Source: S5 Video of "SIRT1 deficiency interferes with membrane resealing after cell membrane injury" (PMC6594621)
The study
The authors injure the plasma membrane of cultured mouse C2C12 muscle cells with a laser, film the cells live, and test whether the protein deacetylase SIRT1 has a role in membrane repair, using SIRT1 inhibitors or siRNA.

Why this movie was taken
It shows undifferentiated C2C12 cells treated with DMSO, apparently the vehicle control for the SIRT1 inhibitor Ex527 (10 µM). The medium contains FM1-43 (green), a membrane-impermeable fluorescent dye; its influx into a cell is used to monitor membrane resealing. A 1 × 1 µm area was irradiated with a 405 nm laser, five times over about 20 s, after about 20 s of pre-injury imaging. The white arrow probably marks the injury site (not explained in the text). Single panel, confocal, 100x objective, one image about every 5 s; the printed clock (h:mm:ss) runs from 0:00:00 to 0:04:44. The scale bar length is not stated for this movie (20 µm in the similar figure panels).

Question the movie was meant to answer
After laser injury of a DMSO-treated cell, does FM1-43 fluorescence change, where and over what time, and does the membrane at the injured site change shape?

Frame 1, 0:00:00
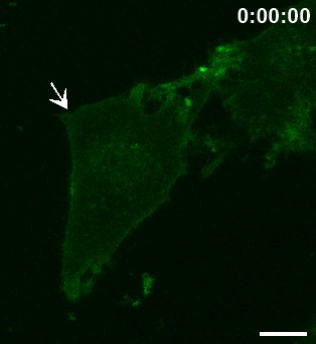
This undifferentiated C2C12 myoblast is intact and at rest, its plasma membrane still keeping FM1-43 out of the cytoplasm. The dye fluoresces weakly in water and strongly in lipid, so in a sealed cell it reports mainly the outer leaflet. Accordingly, the signal is a faint outline and a dim, even haze over the spread body, probably surface membrane close to the focal plane. The membrane is brighter where it folds or overlaps, as in the ruffle-like edge around a dark gap and at the contact with the neighbouring cell. A few bright spots are probably endocytosed dye or folded membrane.

The laser will probably strike the thin corner at the arrow, which shows no dye accumulation yet. A hole there would let in FM1-43, which would light up internal membranes, and also Ca²⁺. In other studies of muscle cells, Ca²⁺ entry recruits annexins and dysferlin and drives vesicle fusion and membrane remodelling that close the wound. Once the hole seals, dye entry should stop, so a plateau would suggest repair and a continuing rise would suggest failure. With SIRT1 presumably uninhibited in DMSO, this cell provides the baseline repair response against which Ex527 is compared.

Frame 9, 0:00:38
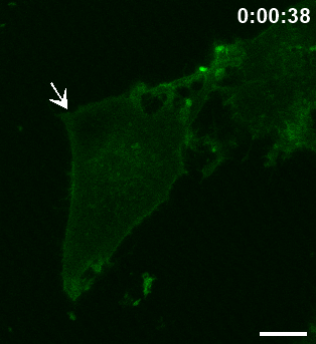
The cell shows no clear FM1-43 entry yet, although by the protocol's timing the laser series is under way and nearly finished. Instead, its surface just inside the arrowed corner loses signal. A round dark patch is already deepest at 25 s, when its centre has lost about 70% of its signal. It is about half a scale bar across (roughly 10 µm if the bar is 20 µm), far beyond the 1 × 1 µm target, and it widens a little by 34 s while the rest of the cell keeps its haze. Its centre lies some 8 µm in from the arrow tip, so the laser probably struck there rather than at the very tip. The 405 nm light is probably bleaching dye in the membrane. Bleached and fresh dye then exchange by lateral diffusion in the fluid lipid, spreading the loss over several micrometres within seconds, though stray laser light could also widen it. This fits the earlier reading that the haze is mostly surface membrane.

By 38 s the patch is shallower and the corner is regaining signal, though it is still below its resting level. Dye exchange would do this, and so would a first trickle through a breach. The corner keeps its shape, with no bleb or retraction. Slight reshaping around the distant gap is probably ordinary edge motility.

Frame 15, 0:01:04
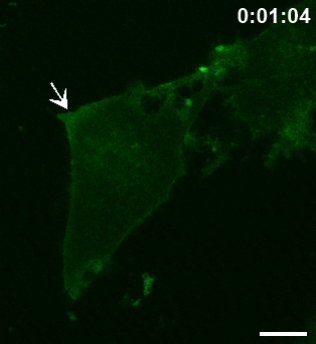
The wounded corner is now taking in FM1-43, strongly and fast. The dark patch is still visible at 43 s, but the corner beside it has already recovered. By 49 s the corner holds about twice its resting signal and the patch itself has passed its resting level; by 64 s the corner stands at about 2.5 times rest. Lateral exchange and fresh dye from the medium should only restore the original level, so dye is probably passing through a breach and binding internal membranes nearby. Because refilling and entry run together here, the refilling by itself says little about whether the dark patch was bleaching.

The rise is steepest in the first ten seconds or so and then slows. It is graded away from the corner along both adjoining edges and inward, and the far half of the cell is unchanged. Local vesicle fusion or membrane folding could add signal too. It is too early to call a plateau.

The corner keeps its pointed shape, without a clear bleb or retraction. The fine thread at its tip was faintly visible before the injury, so it is not a response to the wound. Softer detail around the distant gap may reflect local edge movement or a slight focus shift.

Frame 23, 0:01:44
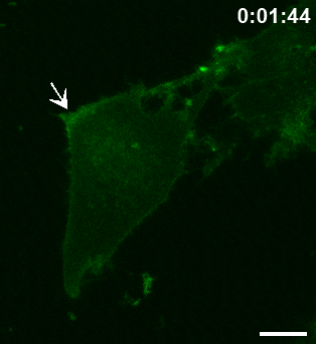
The cell keeps gaining FM1-43, and the dye is starting to reach beyond the wounded corner. The corner climbs to about three times its resting signal by 84–104 s, more slowly than in the first seconds. At the same time the haze of the cell body begins to brighten from the wounded side. Membrane about 20–25 µm from the corner (taking the bar as 20 µm) is roughly a quarter above rest by 104 s, while the far part of the body has hardly changed and the neighbouring uninjured cell does not brighten. This order in space and time fits dye entering at the corner and spreading slowly inward, captured on internal membranes as it goes. The breach may therefore still be admitting dye. Endocytosis of dyed surface membrane, which wounding triggers in other cells including muscle (PMC3776555), could also contribute.

Most of the extra signal still sits in a narrow rim along both adjoining edges. Its rough, beaded texture also fits folded or newly added surface membrane, as when vesicles fuse near a wound, and FM1-43 cannot separate these.

The corner shows no obvious bleb. Fine projections on the upper edge and the loss of the ruffle beside the distant tail are probably ordinary motility.

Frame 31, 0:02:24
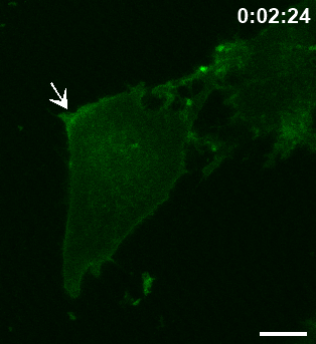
The wounded corner has stopped gaining FM1-43, but the cell as a whole has not. The rim stays at about three times its resting level from 104 to 144 s, with only small fluctuations. Meanwhile the body keeps brightening steadily, and the gain now extends past the middle of the cell: the region about 35–45 µm from the corner goes from under a tenth to almost a fifth above rest. The uninjured neighbour stays level. A flat corner could mean that nearby membranes are saturated, so it is not proof of sealing.

The total dye signal rises without the corner losing any, so redistribution of dye already bound there cannot explain the body's gain. Slow continued entry is the simplest reading. Freed or weakly fluorescent dye binding deeper membranes after the hole closed, or endocytosis of labelled surface, could do the same. The distal tail does not brighten.

The corner keeps its pointed shape, and its rim looks narrower, smoother and less beaded, perhaps as membrane folds settle. The fine thread at its tip is probably a retraction fibre or filopodium. No bleb or shed membrane is evident. Near the tail, the ruffled edge thins into short spikes, which is probably ordinary protrusion and retraction in a cell that remains active.

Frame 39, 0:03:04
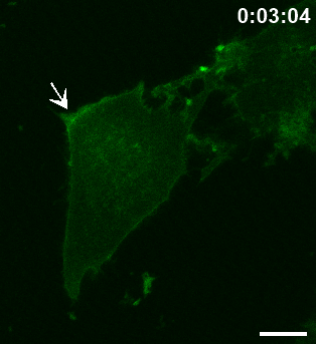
The wounded cell's FM1-43 signal is still spreading and has not yet levelled off. Over these 40 s the body brightens again, to about a third above its resting level, and the gain now takes in membrane about 50 µm from the corner. The corner and upper edge also rise slightly. The uninjured neighbour brightens by a few per cent and its edges look crisper, so a small focus change accounts for part of the gain, but the wounded body gains about three times as much. A breach that leaks slowly, or dye moving from the wound region to deeper membranes, would explain this better than one that sealed in the first minute.

The rim along the upper edge narrows into a sharper line, while the corner keeps its shape and fine thread, without a bleb or visible loss of membrane. Any repair here involves little lasting deformation. The larger changes lie elsewhere: beside the gap, the ruffled margin gathers into a sharp point between about 150 and 184 s, and the short spikes near the tail shrink back. Actin-driven retraction against remaining adhesions probably produces both. Their distance from the wound suggests ordinary motility, though a wider response to Ca²⁺ entry cannot be excluded.

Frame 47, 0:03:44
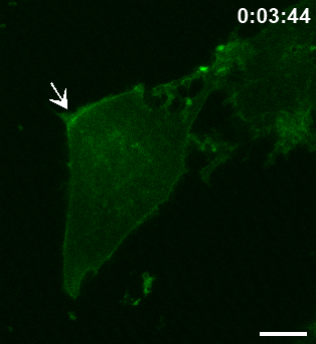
The wounded cell's FM1-43 signal is now slowing toward a plateau, about three minutes after irradiation ended. The corner shows only a small further rise, and the body gains only a few per cent over these 40 s, much less than in the previous interval; the part farthest from the wound is the last to catch up. This slowing is the first sign, in the cell as a whole, that dye entry is ending, as expected if the breach has closed or become very small. Filling of the available internal membranes would look the same. Grainy patches in the body persist and are probably surface folds or dyed internal membrane.

At the wound, the signal forms a thin, smooth line along the upper edge, with a fainter fringe and corner tip outside it. The line has been sharpening for over a minute, so membrane may be settling along a tightened cortex, although a small focus change could add to it. The corner still has no bleb.

Beside the gap, the sharp point shortens into a rounded, brighter knob, probably as its actin-supported protrusion retracts and membrane gathers. This continues the reshaping noted earlier, away from the wound.

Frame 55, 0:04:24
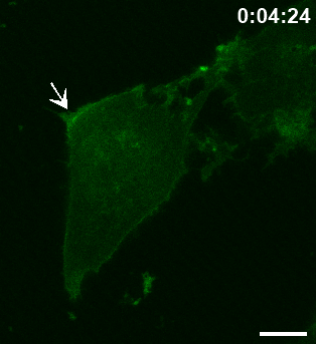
The wounded cell has stopped gaining FM1-43, almost four minutes after irradiation ended. The body holds at about 40% above its resting level and the corner, still far brighter, drifts down slightly. This is the first interval in which both are level, so a breach that has sealed or nearly sealed becomes the simplest reading. The uninjured neighbour dims by several per cent over the same time, so bleaching or a focus change could be hiding a slow remaining leak.

The line along the upper edge stays narrow, although the fringe outside it fills in near the corner. The earlier suggestion of a tightened cortex therefore stands, without being proven. The thread at the corner tip and fine fibres along the adjoining side show more clearly. These are probably retraction fibres or filopodia near the substrate, so a slightly lower focal plane could explain their appearance. The corner itself neither blebs nor retracts.

Beside the gap, the rounded knob flattens into a blunt, angular margin, so its retraction did not simply continue. Local actin-driven edge remodelling is the probable cause, though focus may contribute.

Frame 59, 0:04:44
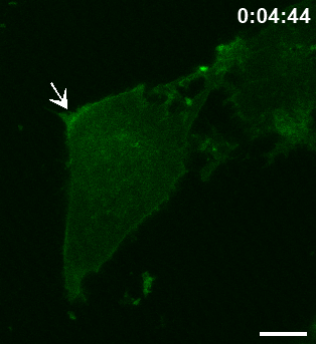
The wounded cell ends the movie with FM1-43 concentrated at the injured corner, at about three times its resting level, and with a lasting gain of roughly 40% through most of its body. Only the distal tail shows little or none, and the uninjured neighbour has not brightened at all. Neither the corner nor the body rises in these last seconds, so the levelling seen in the previous interval holds. This supports a breach that admitted dye for some minutes and then sealed or nearly did. The neighbour is still dimming slightly, so a very small leak offset by bleaching or focus cannot be excluded, nor can the dye show how much of the corner signal is internal rather than folded or added surface membrane.

The line along the upper edge is slightly dimmer but still narrow, and the corner tip and its thread persist. The margin thus ends a little smoother and sharper than in the minute after wounding. No bleb or retraction has appeared at the wound.

Near the gap, the thin membrane web keeps rearranging, with a small opening clearer beside its bright spot, and the tip of the tail splays into a small ruffle. Both are probably ordinary actin-driven edge motility.

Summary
The plasma membrane of a C2C12 myoblast keeps FM1-43 outside, where the dye marks surface lipid. A breach would let it reach internal membranes until repair closed the hole. In other muscle-cell studies, Ca²⁺ entry drives that repair through annexins, dysferlin and vesicle fusion (PMC7565960), none of which is labelled here.

At rest (0:00) the cell showed only a faint outline and haze. Around irradiation (0:25–0:43) a round patch just inside the arrowed corner lost signal, probably by bleaching. The corner then brightened fast, to twice its resting level by 0:49, about 2.5 times by 1:04 and three times by about 1:24–1:44, after which it rose little. From about 1:10 the extra signal also spread slowly inward, reaching parts of the body in order of their distance from the wound, until about 3:40. The body then held at some 40% above rest to 4:44, while the uninjured neighbour did not brighten. The breach probably admitted dye for minutes and then closed or nearly closed. Meanwhile the distant ruffled edges kept remodelling.

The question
Mostly answered for this cell. FM1-43 fluorescence does change: it dips beside the corner (0:25–0:43), rises steeply there and along both adjoining edges (0:44 to about 1:44), and spreads into the body more slowly (about 1:10 to 3:40) before levelling off. This pattern fits entry followed by late resealing. However, the dye cannot separate internal membrane from folded or added surface membrane, endocytosis could carry dyed surface inward, and saturation, bleaching or focus shifts could affect the plateau.

The injured membrane changes shape only slightly. The corner stays pointed, shows no clear bleb or retraction, and its fine thread was faintly present before injury. The rim along the upper edge narrows from about 1:30 and is still narrow at the end. One control cell cannot show SIRT1's role. In the single matching Ex527 movie the signal at the irradiated spot reached about seven times rest, against under three here, and 33–44 µm away (taking the bars as 20 µm) it reached about three times rest, against 1.4. That fits poorer resealing, but the cells differ in shape and starting signal.

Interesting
1. The dimmed patch was some 10 µm across, far beyond the 1 × 1 µm target, and was already growing shallower by 0:38. This probably reflects bleaching and dye exchange in fluid membrane (fairly confident); a weaker dip preceded the rise in the Ex527 movie too. Sub-injury laser doses, and a comparison with a lipid-anchored fluorescent protein that cannot be replenished from the medium, would test it.

2. The corner levelled off about two minutes before the body did. The breach may have leaked slowly while membranes at the corner were saturated, or dye may have moved to deeper membranes, by diffusion or endocytosis, after an earlier closure (uncertain). A reading at the corner alone would date sealing too early. Adding a second impermeable dye at different times after wounding, together with a tagged plasma-membrane protein and a vesicle-fusion reporter, could separate these.

3. The ruffles near the gap and tail thinned or sharpened after injury. Ordinary motility is most likely, but a cell-wide Ca²⁺ response is possible (low confidence in a link to injury). Imaging Ca²⁺ and F-actin in wounded and unwounded cells, with and without external Ca²⁺, would test it. Longer pre-injury filming would show the baseline motility.

